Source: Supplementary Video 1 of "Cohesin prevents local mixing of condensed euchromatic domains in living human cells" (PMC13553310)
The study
The authors image and track single nucleosomes in living human cells, together with super-resolution microscopy, to ask how the cohesin complex affects the organisation and motion of chromatin, especially active euchromatin.

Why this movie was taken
It shows the basic imaging and tracking method. A living HCT116 cell (human) expresses the histone H2B fused to HaloTag; no depletion or drug treatment is stated for this cell. A very low dose of the fluorescent ligand TMR labels only a small fraction of H2B-Halo, genome wide, in both euchromatin and heterochromatin. Oblique (HILO) laser illumination excites a thin layer of the nucleus. Greyscale is TMR fluorescence. Left: the recording. Right: the same recording with circles on the dots being tracked; the meaning of the circle colours is not stated. Recorded at 50 ms per frame under continuous illumination; the printed clock runs from 0.00 to 4.95 s. Scale bar 5 µm. The signal outside the round nuclear area is not explained in the paper.

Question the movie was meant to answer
Can individual labelled H2B molecules be seen and followed over time in a living nucleus, and how do the dots behave in position and brightness?

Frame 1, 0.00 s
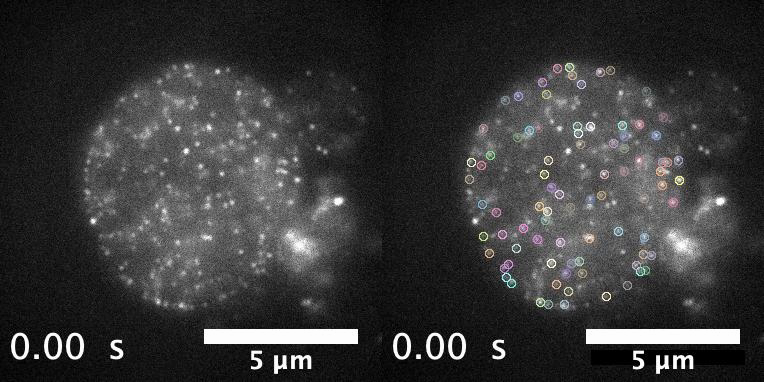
The nucleus of this living HCT116 cell holds its genome as chromatin, DNA wrapped around histone octamers into nucleosomes. Each nucleosome carries two H2B copies, and most H2B should stay incorporated over five seconds, so a labelled H2B should report the position of its nucleosome. Nucleosomes jiggle under thermal forces while the DNA polymer, contacts with neighbours, cohesin and attachment to the nuclear lamina hold them back. In other human cells, nucleosomes at the lamina-rich nuclear surface move less than those in the interior (PMC6504897). The recording tests whether single nucleosomes can be followed well enough to measure that constrained motion.

At this moment the nucleus looks like an intact interphase nucleus, with no condensed mitotic chromosomes. It is about 14 by 16 µm; the printed bar would halve this, but the paper shows the same recording as its DMSO-treated control with a bar half as long, and only that scale makes the dots as wide as diffraction requires (about 0.27 µm). Distances in these notes use it. TMR-labelled H2B appears as roughly 150 separate dots through the interior and along the rim, where chromatin lines the envelope. Sparse labelling makes the dots resolvable, so gaps between them need not lack chromatin. The haze is probably labelled H2B out of focus. About half the dots are circled for tracking; some bright ones are not. The dots beyond the rim partly follow a rounded outline and may belong to a neighbouring nucleus, while the bright patch remains unexplained. One frame cannot yet show motion or single-molecule bleaching.

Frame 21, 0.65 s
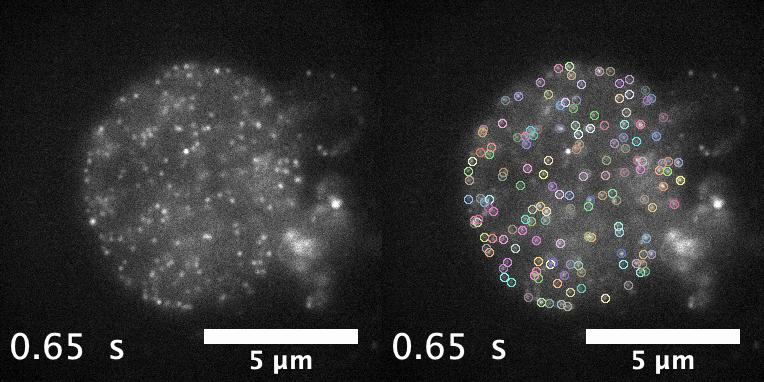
The labelled nucleosomes jiggle but stay close to where they started, as expected for beads on a crowded, tethered polymer. After 0.65 s the median tracked dot lies about 75 nm from its starting point, localisation error included, and neighbours keep their arrangement. The mean square displacement rises from about 0.003 µm² at 50 ms to only about 0.010 µm² at 0.5 s, a threefold rise for ten times the time, where free diffusion would give tenfold. Free H2B moves too fast to be seen as a dot at this frame time (PMC6504897), so these molecules are almost certainly incorporated in chromatin. The nucleus shifts by only a few nanometres as a whole, so its drift contributes little.

Individual signals end abruptly. In a close pair near the centre, about 0.5 µm apart, the lower member keeps its brightness until 0.40 s and drops to about a third of it by 0.45 s, while its partner shines on unchanged. One dye bleaching explains this best; histone loss is unlikely so soon. Circled dots roughly double within the first 0.1 s, which reflects newly started tracks and not new nucleosomes. The nuclear haze loses about 12% of its brightness, probably by bleaching.

Outside the nucleus, the brightest spot moves about 0.2 µm and the material around it changes shape while the chromatin holds its pattern, so it behaves unlike chromatin.

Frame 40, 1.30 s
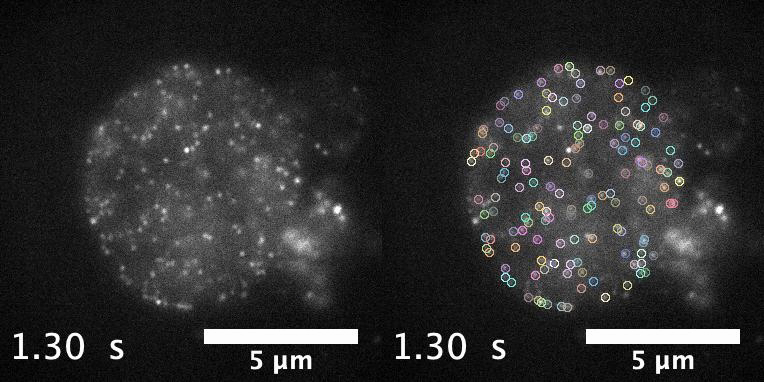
The labelled nucleosomes are still held locally: over a further 0.65 s the median tracked dot, taken over rim and interior, moves about 90 nm. Dots followed from the start lie about 73 nm from their origin at 0.65 s and 88 nm at 1.30 s. Free wandering would raise that distance by about 40% over the same doubling of time, so motion is slowing with time, as for thermal jiggling on a chain restrained by neighbouring chromatin and, probably at the edge, by the lamina. By eye, the rim and interior cannot be ranked for mobility.

A lost track need not mean a lost nucleosome. A close pair in the lower right interior drops to one circle at 1.10 and 1.15 s, then two dots are circled at nearly the same place from 1.20 s. Two signals can still be made out there while one is uncircled, so a brief missed detection is the likelier reason, though TMR blinking is possible. A bright dot at the left rim also remains visible although it is no longer circled at 1.30 s. The nuclear haze is now down to about 77% of its starting level, probably through bleaching.

Outside the nucleus, the brightest spot shifts about 0.4 µm and gains a neighbour, so it is not bound by the same restraint; its identity remains unknown.

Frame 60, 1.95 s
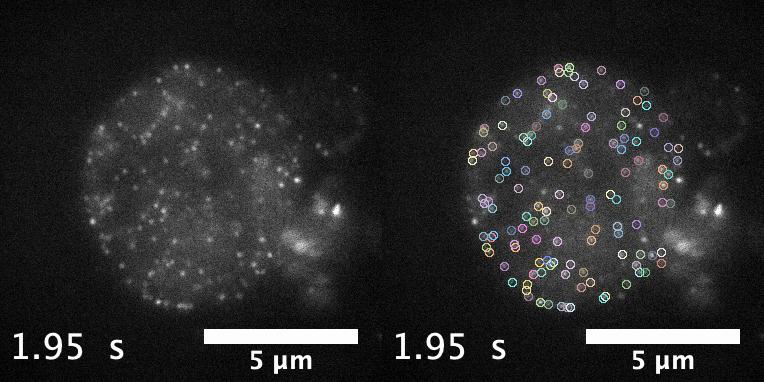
The clearest change is one very bright H2B signal near the nuclear centre losing its emission in two abrupt steps while keeping its place. It holds a steady level until 1.60 s, falls by a third between 1.60 and 1.65 s, stays at that intermediate level until 1.80 s, then falls by a similar amount between 1.80 and 1.85 s, leaving a faint remainder. Two steps of similar size, each within one or two frames and with no sideways movement, fit two TMR dyes bleaching one after the other, so this dot held at least two labelled H2Bs too close to resolve. Its faint remainder may be a further, dimmer or out-of-focus signal. Gradual movement out of the thin lit layer would not give such plateaus. The signal is circled by 1.60 s, so the earlier lack of a circle did not mean it was unsuitable throughout.

Elsewhere, chromatin still confines its nucleosomes: the median tracked dot ends about 75 nm from its position at 1.30 s, and the steadiest bright one, at the right rim, typically shifts less than 50 nm in that time. Fewer dots are visible, about 115 against 140 at the start, consistent with continuing bleaching under steady illumination.

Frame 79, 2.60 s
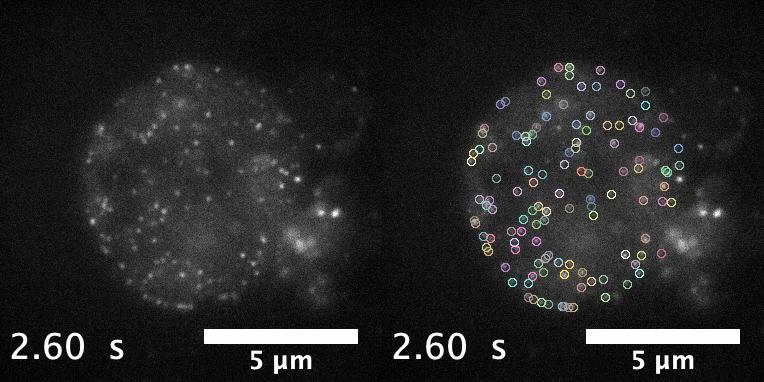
The chromatin still holds its labelled nucleosomes in place, while fewer of them keep emitting. The median tracked dot ends about 75 nm from its position at 1.95 s, and bright H2B signals on the left, right and upper rim and a row along the lower rim keep their arrangement. A dot at the lower right rim, by contrast, shines at full strength until 2.20 s and is at background from 2.25 s, though its circle lingers for that frame. So complete a loss within one frame fits bleaching of a single dye and would be unlikely for a nucleosome drifting out of the thin lit layer.

Tracks and dyes do not fail together. In the central pair about 0.5 µm apart, the dim signal left at the lower position is uncircled at 2.25 s and circled again from 2.40 s, yet its brightness hardly changes in between, so this is a lapse of detection near the background level. That dim signal itself falls to background by 2.55 s. A bright upper right dot remains visible throughout but is circled only from 2.40 s, so tracks last less time than the nucleosomes stay put.

The brighter spot outside the nucleus shifts by only about 0.1 µm in this interval and its neighbour about as little, so here this material is not clearly more mobile than chromatin.

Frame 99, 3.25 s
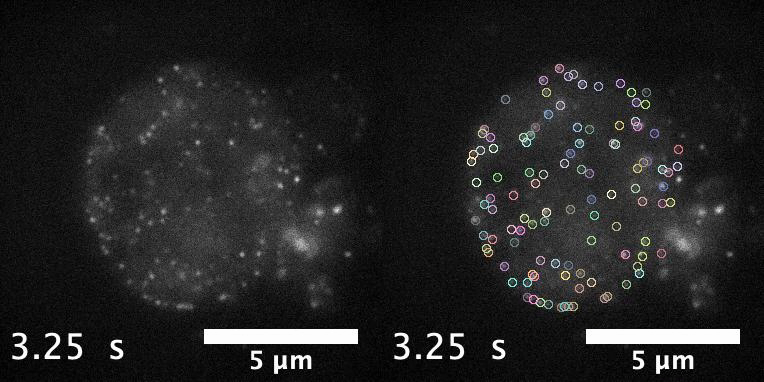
The chromatin keeps confining its nucleosomes, while the population of emitting TMR molecules continues to thin. The median tracked dot ends about 75 nm from its 2.60 s position. Dots that can be followed for two to three seconds lie only about 100 nm from where they began, however long they have been followed, so displacement has almost stopped building up, the mark of confinement.

The losses are individual. The right member of a bright upper-rim pair, about 0.6 µm from its partner, shines steadily until 3.15 s and is at background by 3.20 s, while the partner stays bright and in place. Such a one-frame loss fits bleaching of one dye better than shared movement of that chromatin out of the thin lit layer. In the central pair, the bright upper member, steady from the start, is lost the same way between 2.65 and 2.70 s. A circle stays over its place although little emission remains there.

A bright right-rim dot stays visible but is circled at 3.00 and 3.15 s, not at 3.25 s, so a broken track again does not mean a lost nucleosome.

Outside the nucleus, one bright spot shifts about 0.3 µm and dims, while the other barely moves.

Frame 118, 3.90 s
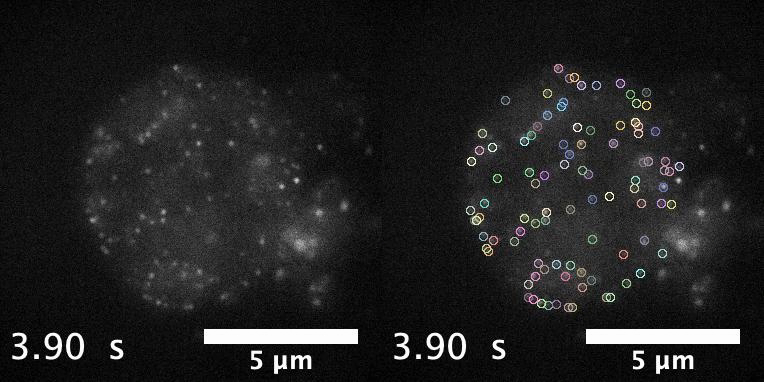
The chromatin goes on confining its nucleosomes as fewer emit: circled H2B dots drop from roughly 105–110 to 95–100, while the median retained dot ends about 60 nm from its 3.25 s position. Two neighbouring dots at the lower left rim, just over 1 µm apart, are lost within one or two frames of each other around 3.85 s, and a crowded row at the bottom rim falls from four circles at 3.65 s to two at 3.70 s, after one of its bright signals had already dropped by 3.40 s. Bleaching explains these losses most simply, though local chromatin leaving the thin lit layer could remove neighbours together.

In a crowded cluster near the upper right rim, the brightest signal drops to about half by 3.30 s. One of the two circles there then lapses between 3.55 and 3.70 s and two or three are drawn from 3.75 s. Faint, overlapping signals are visible there throughout and shift shape, so the tracker probably failed to separate them; TMR blinking cannot be excluded.

Outside the nucleus, one bright spot moves nearly 0.5 µm while its neighbour moves about 0.1 µm, so this material does not drift as one body.

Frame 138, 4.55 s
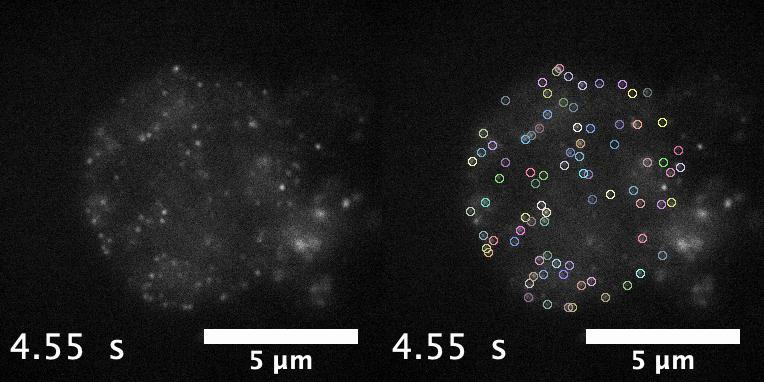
The chromatin still restrains its nucleosomes, even as TMR emission keeps running down. One of the brightest H2B dots, at the right rim, had kept a nearly constant brightness and place since the first frame. It is at full strength at 4.30 s, about a third of that at 4.35 s and at its faint local background from 4.40 s. After such a steady plateau, loss within one or two frames fits bleaching of a single dye, the intermediate value being expected if the dye died partway through an exposure. The central signal seen earlier, with its long intermediate plateau, held more than one dye. Blinking or a jump out of the thin lit layer remains possible, since the dot could still return.

Its neighbour, just inside the rim, is also followed until 4.30 s and then loses its circle, yet it shines on at almost the same spot through 4.55 s, so only its track has ended.

Circled dots fall from about 95–100 to 80–85, but the median retained one ends about 65 nm from its 3.90 s position, and a close pair at the bottom rim keeps its place. What limits observation is therefore mainly the dye and the tracking; the nucleosomes are not escaping.

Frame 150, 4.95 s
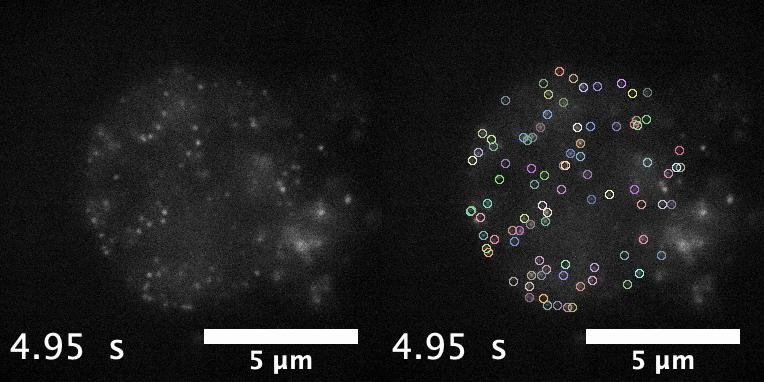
The chromatin still restrains its nucleosomes as the recording ends: the median H2B dot followed through these last 0.4 s finishes about 80 nm from its 4.55 s position, localisation error included, at both rims and inside.

Losses remain individual. The bright signal at the upper pole of the nucleus is at full strength at 4.55 s and down to a quarter to a third by 4.60 s, leaving one circle where two had been. Bleaching of single dyes fits best. In a close interior pair one circle lapses at 4.65 s while the other stays, but the signals there are faint and crowded, so this need not be a lost dye. The dot inside the right rim whose track had ended is circled again from 4.60 s, then only intermittently, yet still shines at 4.95 s.

Circles rise from 80–85 to about 90, so the previous drop was partly fluctuating detection and not bleaching alone.

Individual labelled H2B can thus be followed, in short tracks, showing confined motion. Cohesin's part in that confinement cannot be judged from this one cell without a comparison.

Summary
In this living interphase nucleus, sparse TMR-labelled H2B marks individual nucleosomes. They jiggle thermally, while the DNA chain, neighbouring chromatin and probably the lamina at the rim hold them back. At 0.00 s, roughly 150 dots mark chromatin through the interior and along the edge. Over each 0.65 s step that followed, the median tracked dot moved about 60–90 nm, localisation error included. Over two to three seconds the distance from the start levelled off near 100 nm. The nucleus as a whole drifted less than 30 nm. These distances use the bar of the paper's DMSO-control version of this same recording; the bar printed here is twice as long and would halve them.

The dyes changed more than the chromatin did. One very bright central signal lost its emission in two steps, at 1.65 and 1.85 s, and a right-rim signal that had been steady for 4.3 s vanished between 4.30 and 4.40 s. Bleaching explains most of this, although movement out of the thin lit layer cannot be excluded for every dot. Visible dots fell to about 85 and the nuclear haze to a third of its starting level. Circled dots fell from roughly 105–110 at 3.25 s to about 90 at 4.95 s, with fluctuations. Outside the nucleus, unidentified bright material moved and changed shape.

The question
The movie largely answers this. Separate H2B signals can be followed in a living nucleus: bright, isolated ones for up to the whole five seconds, most for much less. Position is confined: mean square displacement rises from about 0.003 µm² at 50 ms to 0.013 µm² at 0.65 s and 0.018 µm² at 1.30 s, far slower than in proportion to time. Signals that jump far may lose their track, so these values favour slow dots. Brightness usually holds a plateau and then ends within one or two 50 ms frames, as at the lower right rim (2.20–2.25 s) and upper rim (3.15–3.20 s). Nearly all of 43 bright losses measured were this abrupt, the signature of single dyes, which the same method showed in other cells (PMC6504897). The two-step central dot shows that not every dot is one molecule. Circles often lapse over dots that still shine, and a bright dot going fully dark and returning was not found, so blinking remains possible but unproven here. This one cell cannot show what cohesin does, or how euchromatin and heterochromatin differ.

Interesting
The same recording serves in the paper as the DMSO control beside a RAD21-depleted cell. Tracked the same way, the depleted cell's mean square displacement is about 15% larger at 0.5–0.65 s. This agrees with the authors' remark that nucleosomes move faster without cohesin. Confidence is low, because this is one cell each; many cells would be needed.

Close signals might share a chromatin domain and move together, but across pairs of tracked dots closer than about 0.6 µm the displacements were hardly correlated over 0.2–0.5 s. Few such pairs could be followed and localisation error hides weak coupling. Two-colour labelling of closer pairs could test how correlation falls with distance, with and without cohesin.

By 3.90–4.95 s the lower-central nucleus has few dots left but more haze than average, so it is unlikely to be a histone-poor nucleolus; out-of-focus chromatin is likelier. A region left of centre, dim in haze throughout and thinly dotted, is a better candidate for a nucleolus. Confidence is low, since uneven illumination, focus or bleaching could do the same; a nucleolar marker and DNA stain would tell.

The brightest spot outside the nucleus moves 0.1–0.5 µm in 0.65 s, and its neighbour moves independently. It could be in endosomes or lysosomes holding TMR ligand, or autofluorescent granules. I am fairly sure it does not behave like this nucleus's chromatin, but unsure what it is. LysoTracker and cells without HaloTag or without ligand would separate these.

